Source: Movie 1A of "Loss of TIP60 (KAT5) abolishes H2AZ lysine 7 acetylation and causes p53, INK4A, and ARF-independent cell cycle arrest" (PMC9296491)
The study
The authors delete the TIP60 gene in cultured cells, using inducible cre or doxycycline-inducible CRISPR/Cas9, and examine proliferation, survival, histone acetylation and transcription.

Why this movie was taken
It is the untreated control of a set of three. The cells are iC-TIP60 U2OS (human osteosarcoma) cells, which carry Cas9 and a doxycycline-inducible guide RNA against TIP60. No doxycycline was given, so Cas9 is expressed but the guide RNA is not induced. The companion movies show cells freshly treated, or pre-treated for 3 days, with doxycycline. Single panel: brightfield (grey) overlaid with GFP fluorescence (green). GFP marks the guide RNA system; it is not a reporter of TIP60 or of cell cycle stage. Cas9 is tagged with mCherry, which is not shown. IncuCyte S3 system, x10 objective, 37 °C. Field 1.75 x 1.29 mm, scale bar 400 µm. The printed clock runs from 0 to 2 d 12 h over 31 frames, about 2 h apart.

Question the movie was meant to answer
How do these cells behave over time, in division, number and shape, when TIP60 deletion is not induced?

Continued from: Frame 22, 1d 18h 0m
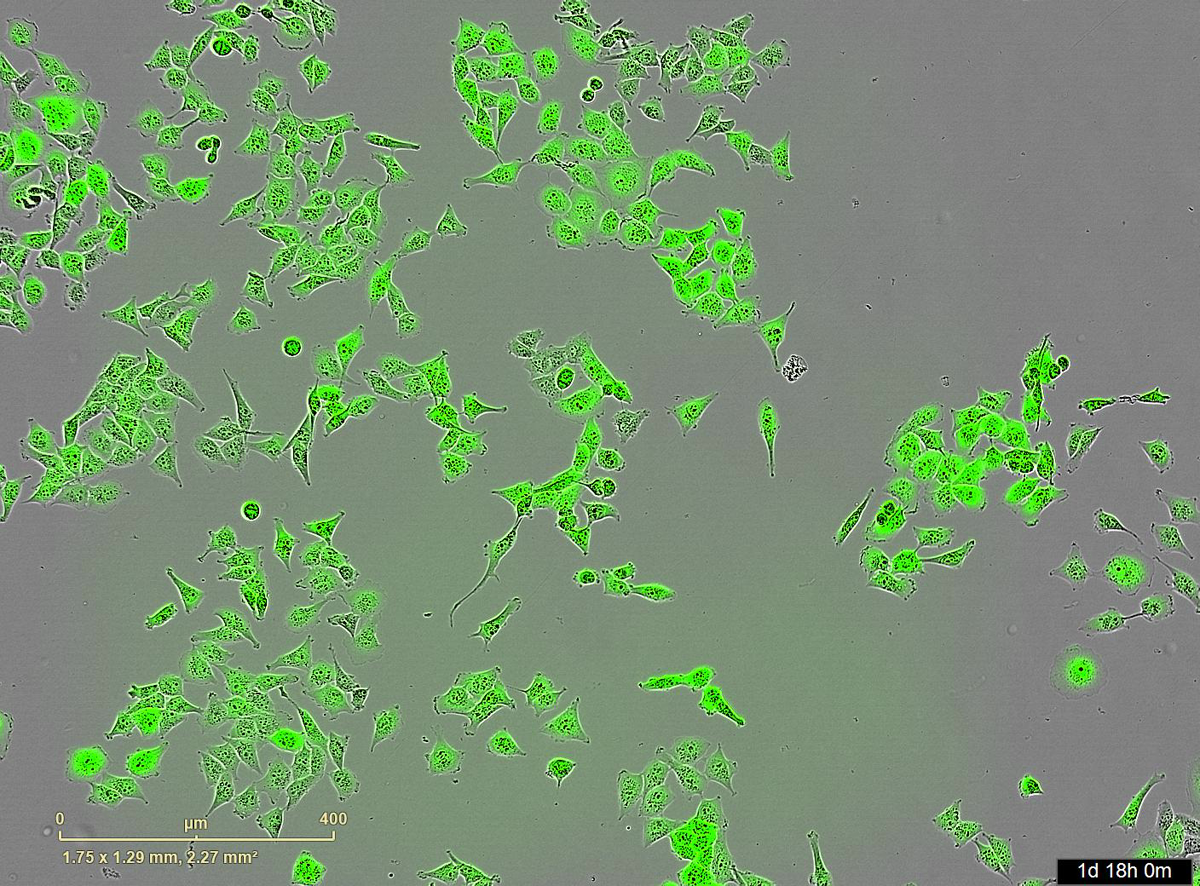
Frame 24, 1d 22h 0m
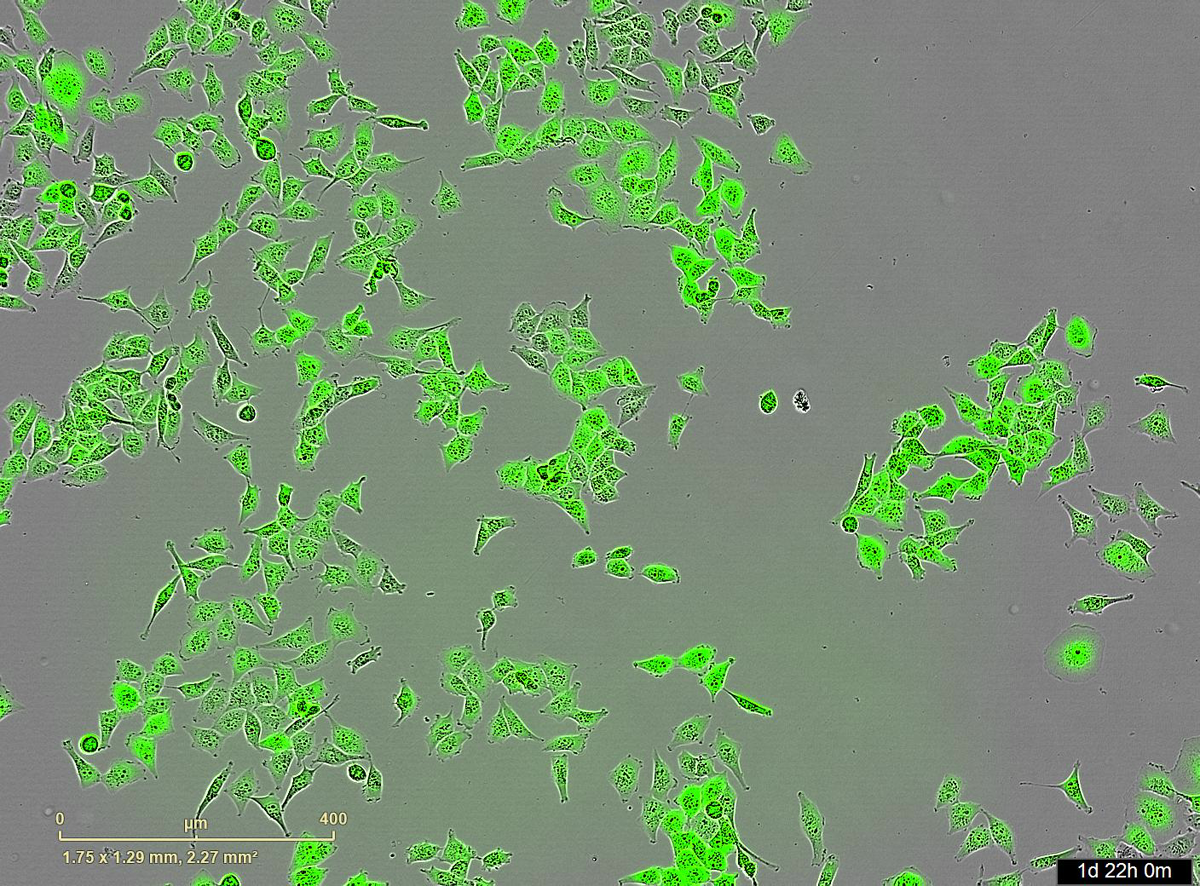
The population is still cycling without synchrony and has reached roughly 465–510 cells, as expected if these cells keep working TIP60. Right of the central group, an isolated spread cell at 42 h is a compact doublet by 44 h and two separated, flattened cells by 46 h, so mitotic rounding, cytokinesis and respreading fit within four hours. Below it, round cells in the central group become doublets and then join the flat sheet, and several rounded cells in the lower-centre patch at 44 h have respread by 46 h. The spindle cell near the drifting bubbly body has just rounded, probably entering mitosis.

In the left-hand island, compact doublet-like cells reappear at 44 h and again at 46 h. Its earlier quiet was therefore probably a gap between divisions rather than contact arrest.

The three-lobed cluster has given way to spread cells, favouring division over death. A new knobbly cluster left of centre is unresolved, but there is no sign of widespread loss.

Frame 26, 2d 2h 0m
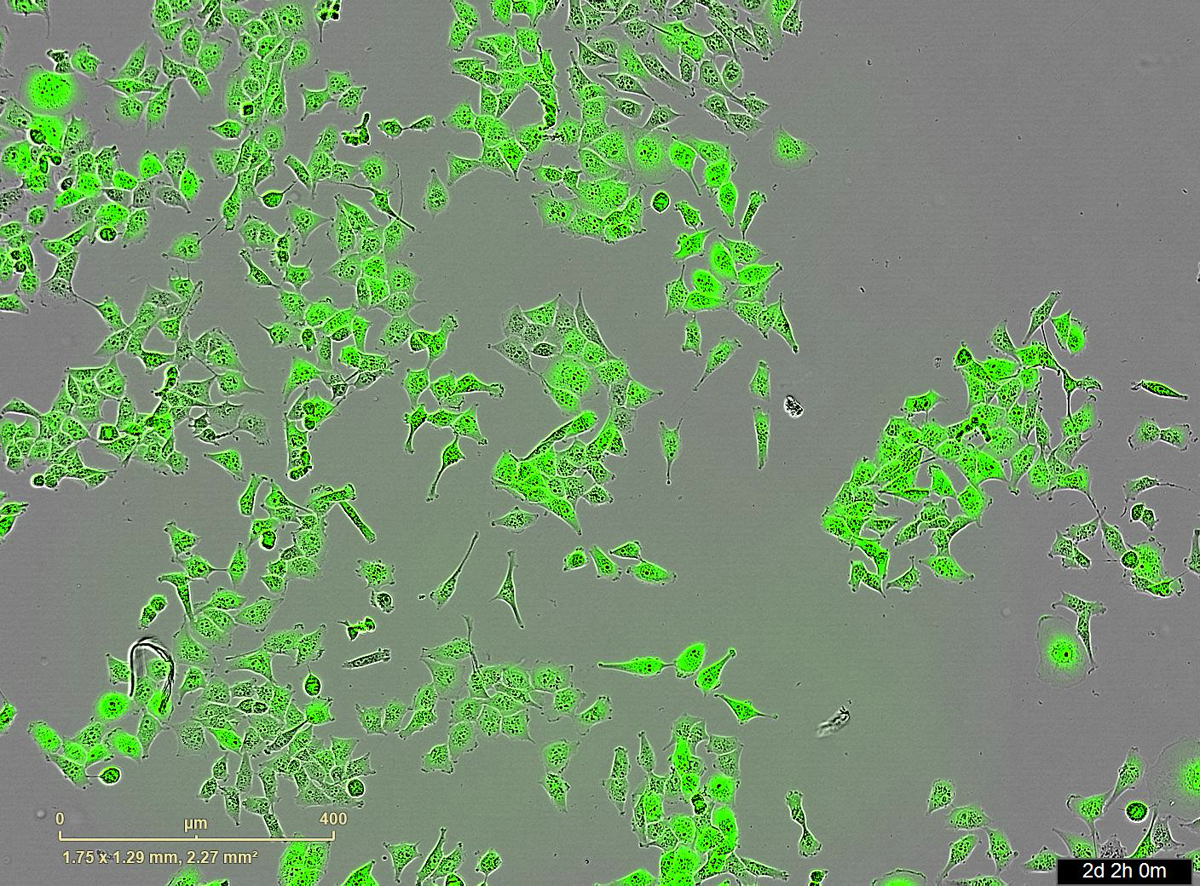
The cells are still entering and leaving mitosis independently, and the population is now roughly 550–610. The spindle cell that rounded beside the drifting bubbly body was indeed entering mitosis: it had elongated by 48 h and is now two narrow daughters, end to end. Near the right edge, a cell round at 48 h has given way to a flattened pair, and a doublet inside the right-hand cluster has gone, leaving a closed sheet. In the left-hand island, new round cells and doublets confirm that contact has not stopped division.

The four strongly GFP-positive daughters from the 38–42 h divisions have stayed flat, as expected in interphase. The two bright sisters near the right edge also remain undivided, now about 44 h after their birth, and the isolated one at lower right keeps spreading wider, which fits a cell that grows without dividing.

The knobbly cluster left of centre has become spread cells, so it was probably dividing. Further up, another lobed body has stayed compact from 48 to 50 h, making abnormal division or apoptotic blebbing more plausible there. Loss remains sporadic.

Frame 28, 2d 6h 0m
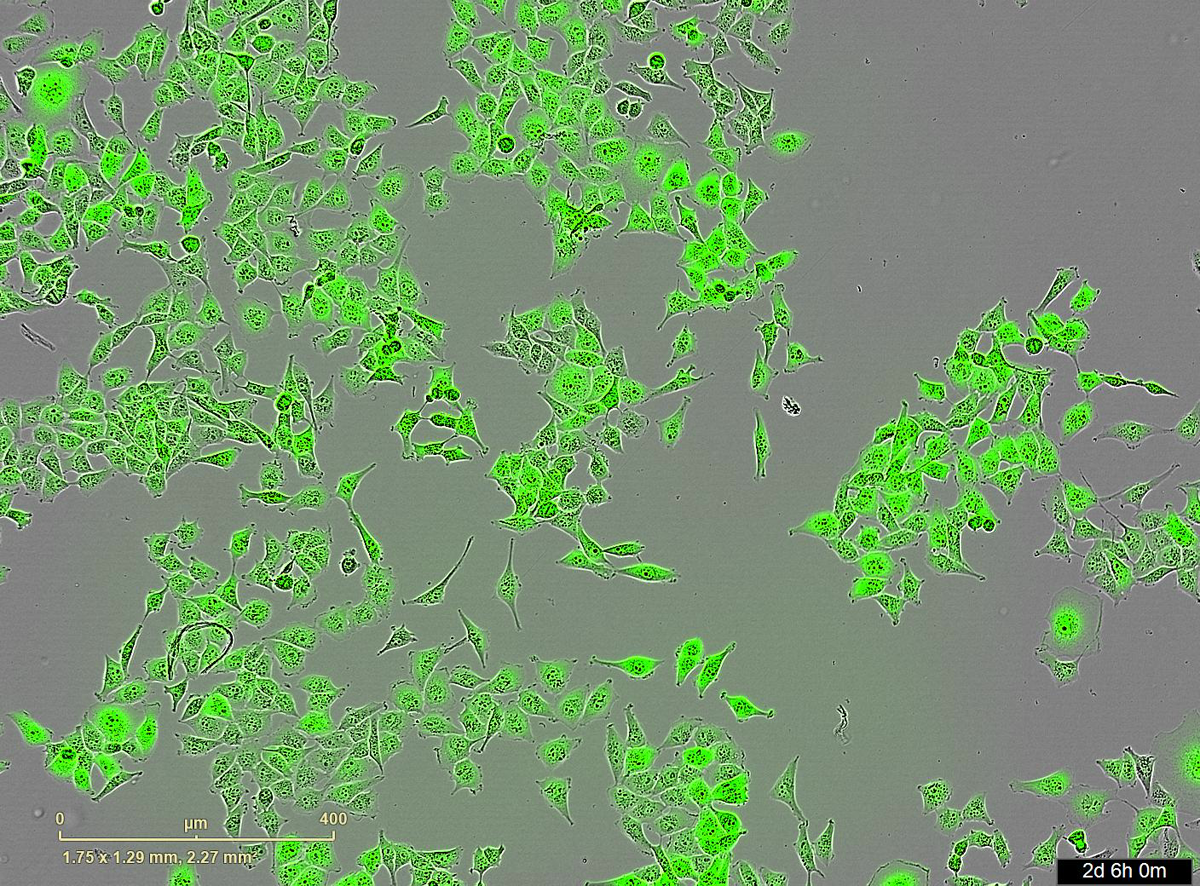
Proliferation continues without synchrony, and local expansion is now visibly filling space: the population is roughly 640–710 cells, though packing makes counts less certain. In the left-hand island, the round cells and doublets of 50–52 h have respread by 54 h into a tighter sheet, leaving a round cell only at its margin, so crowded cells can still rebuild adhesions and insert between neighbours. The round cells near the right edge flatten into spread neighbours by 52 h. Fresh round cells and doublets in the upper-centre and right-hand groups show new mitoses beginning as others finish.

The first of the four strongly GFP-positive daughters has divided: it held one nucleus at 52 h, and two small cells, each with its own nucleus, lie in its place at 54 h, about 14 h after its birth. The other three are still flat. The broad cell at lower right remains undivided, in contrast.

The lobed body I thought more plausibly abnormal has given way to spread cells by 52 h, now favouring slow division, although detachment is possible. A small, bubbly body left of centre may be dying, but loss remains sporadic.

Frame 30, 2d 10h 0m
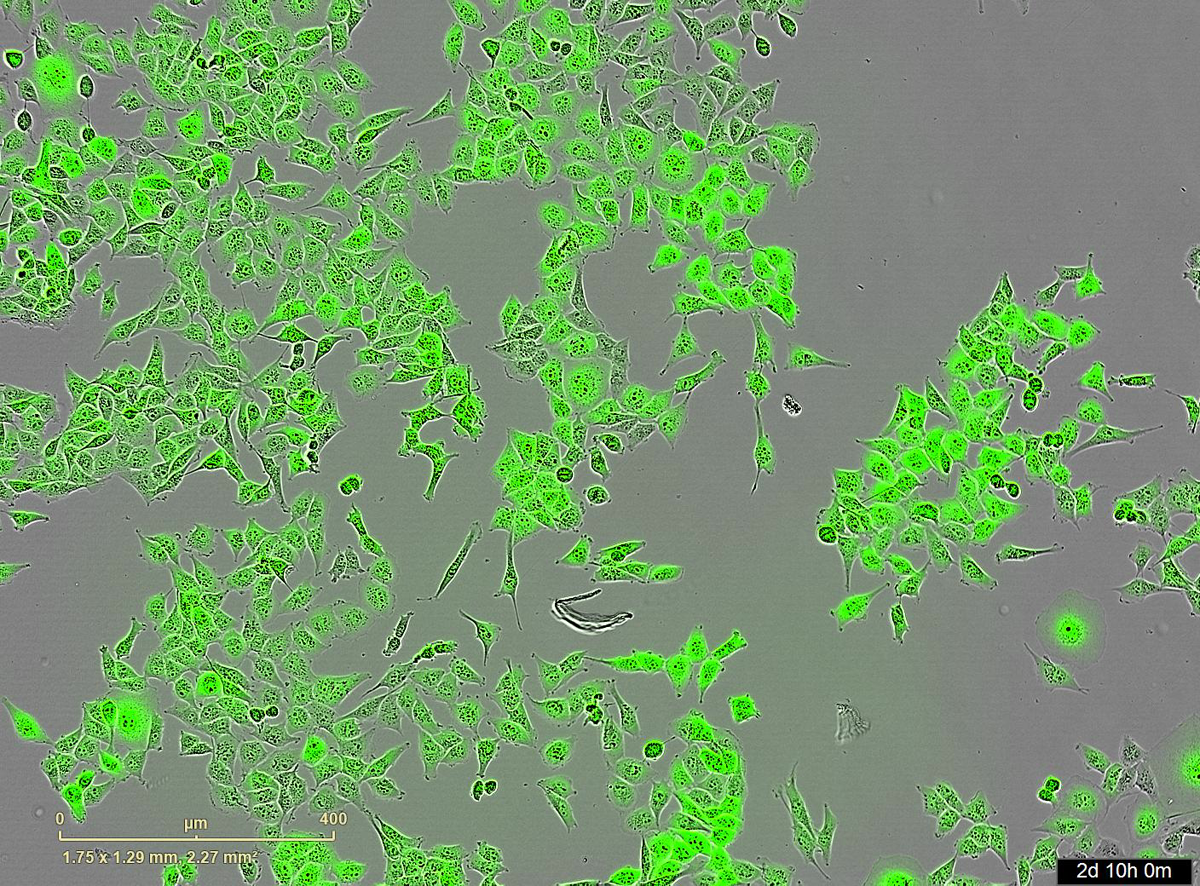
The population is still proliferating without synchrony, now at roughly 730–820 cells, although packing makes the count uncertain. Islands are beginning to meet: the upper-left and upper-centre groups now nearly touch across their gap as new cells occupy the space between them.

In the right-hand cluster, the doublet at the lower edge flattens by 56 h, while at 58 h several new doublets line the same side. At the opposite margin, a broad, tapered cell still spread at 56 h has probably become the round cell now there, suggesting mitotic entry within two hours. A round cell with a dark midline bar in the central group is probably at metaphase.

The strongly GFP-positive family gives a direct cycle time. Two more of its four members have divided by 56 h, about 14–16 h after birth, so that six daughters now lie together, and the fourth has drawn in its tapered ends and become compact at 58 h, probably preparing to divide. These cells are therefore cycling in clearly less than a day.

The small bubbly body left of centre gives way to spiky, spreading cells, so it was more likely dividing than dying. Small lobed clusters at lower centre and far left are unresolved, but there is no widespread loss.

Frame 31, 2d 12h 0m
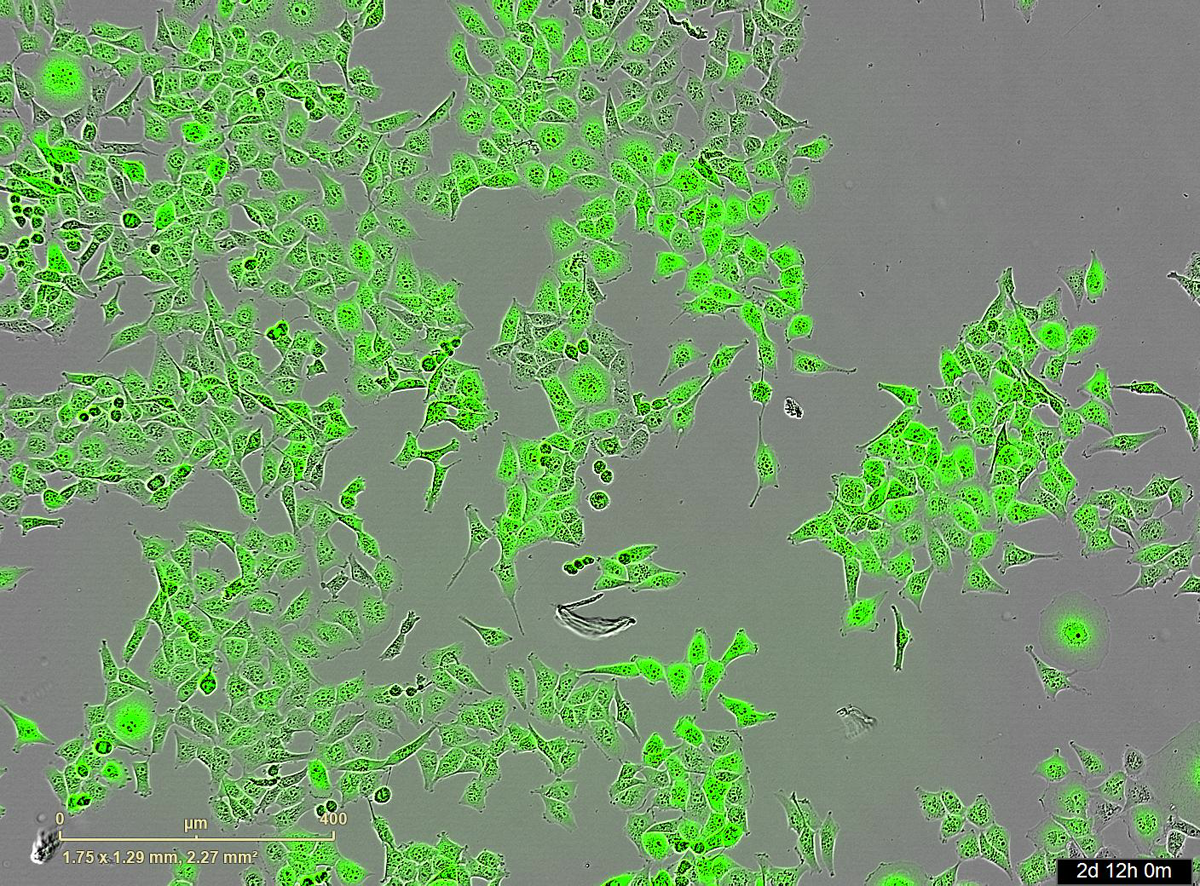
The cells end the movie still dividing without synchrony, now roughly 780–880, so neither crowding nor time in culture has visibly halted the cycle. In the right-hand cluster, the doublets along one side have respread into a sheet; the round cell at the opposite margin has given way to flattened cells, supporting mitosis. The probable metaphase cell in the central group has also gone, presumably divided. In the small group just below, a spread cell has become a compact body of three rounded lobes within two hours, either a doublet with a large bleb or a multipolar division, and new round cells and doublets fill the left-hand and upper-left islands.

The lower-centre lobed cluster has become spread cells, favouring division. The last of the four strongly GFP-positive daughters has divided too, so that family now numbers eight, each member having divided within about 14–20 h of its birth. The broad cell at lower right is the exception, still undivided about 54 h after its birth. The drifting bubbly remnant persists, and there is no widespread loss.

From about 65–70 cells, this is roughly three and a half doublings in 60 h, or one every 16–17 h, which agrees with the cycle times read from single families. That is the baseline expected with TIP60 intact, though TIP60 itself is not measured here.

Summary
These U2OS cells carry Cas9, but without doxycycline the guide RNA should not be induced, so TIP60 should stay intact. In other work TIP60 acetylates histones and supports transcription and DNA repair. At 0 h about 65–70 mostly compact cells are still settling. By 8 h they have flattened into polygons and spindles, as expected once adhesions and actin protrusions form, and the first divisions appear. From then on, individual cells round up, split and respread, usually within about four hours, without synchrony. Daughters either crawl apart or stay together as probably clonal islands. The population reaches roughly 185–195 at 24 h, 310–330 at 36 h, 550–610 at 50 h and 780–880 at 60 h. Islands thicken and begin to merge by 58–60 h, yet round cells and doublets still appear inside them. Most lobed clusters that looked like possible deaths later gave way to spread cells, and the bubbly body that drifts between groups was GFP-negative dead material from the start. Possible deaths stayed isolated.

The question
Without induced deletion, the cells attach, flatten, crawl and divide throughout 60 h with little visible loss. Growth implies a doubling time of about 16–17 h, both from the start and from 24 to 60 h. Single families agree: four strongly GFP-positive daughters born at about 40 h all divided again 14–20 h later, and a very large cell that very probably divided at 20–22 h had daughters that entered mitosis about 14 h after that. Interphase cells stay polygonal or spindle-shaped, and mitotic rounding is brief and reversible. The movie answers the question clearly for number, division and shape in this one field; 0, 24, 36, 50 and 60 h show the rise, and the 4–8, 42–46 and 52–60 h frames show divisions. It answers only partly for survival, since no death marker is present. It cannot confirm intact TIP60. The companion movie of cells pre-treated with doxycycline gives the contrast: numbers there only about double in 60 h, and many cells become broad and flat, against a roughly 12-fold rise here.

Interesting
1. Two strongly GFP-positive sisters near the right edge, born at about 6 h, stop dividing while their neighbours cycle. One can be followed undivided to about 50 h, the other to 60 h as its GFP-positive area grows about threefold from 24 h. Size alone is not the sign of arrest, since the very large cell in the upper centre very probably divided and its daughters divided again. In other, non-transformed cells, DNA damage in the mother raises p21 in both sisters and can arrest them in G1 (PMC5364389); background guide leakage is another explanation, as these cells look like the flat ones in the pre-treated movie. The shared arrest is clear, its cause is not. p21 and senescence staining, DNA content and sequencing of the target site, compared with parental cells, would separate these.

2. GFP brightness differs between islands but is often similar within one, notably the bright right-hand cluster. This probably reflects inherited differences in construct copy number or silencing, and might make deletion uneven after doxycycline. I am moderately confident; clones were not fully tracked. Sort cells by GFP, induce, then measure guide RNA, editing and TIP60 protein.

3. Division continues inside crowded islands to 60 h, and the population shows no clear slowing, suggesting weak contact inhibition. I am fairly confident that contact alone does not stop division, but the rate inside islands was not measured separately. Tracking cycle length against local density, with EdU and YAP staining through confluence, would test it.

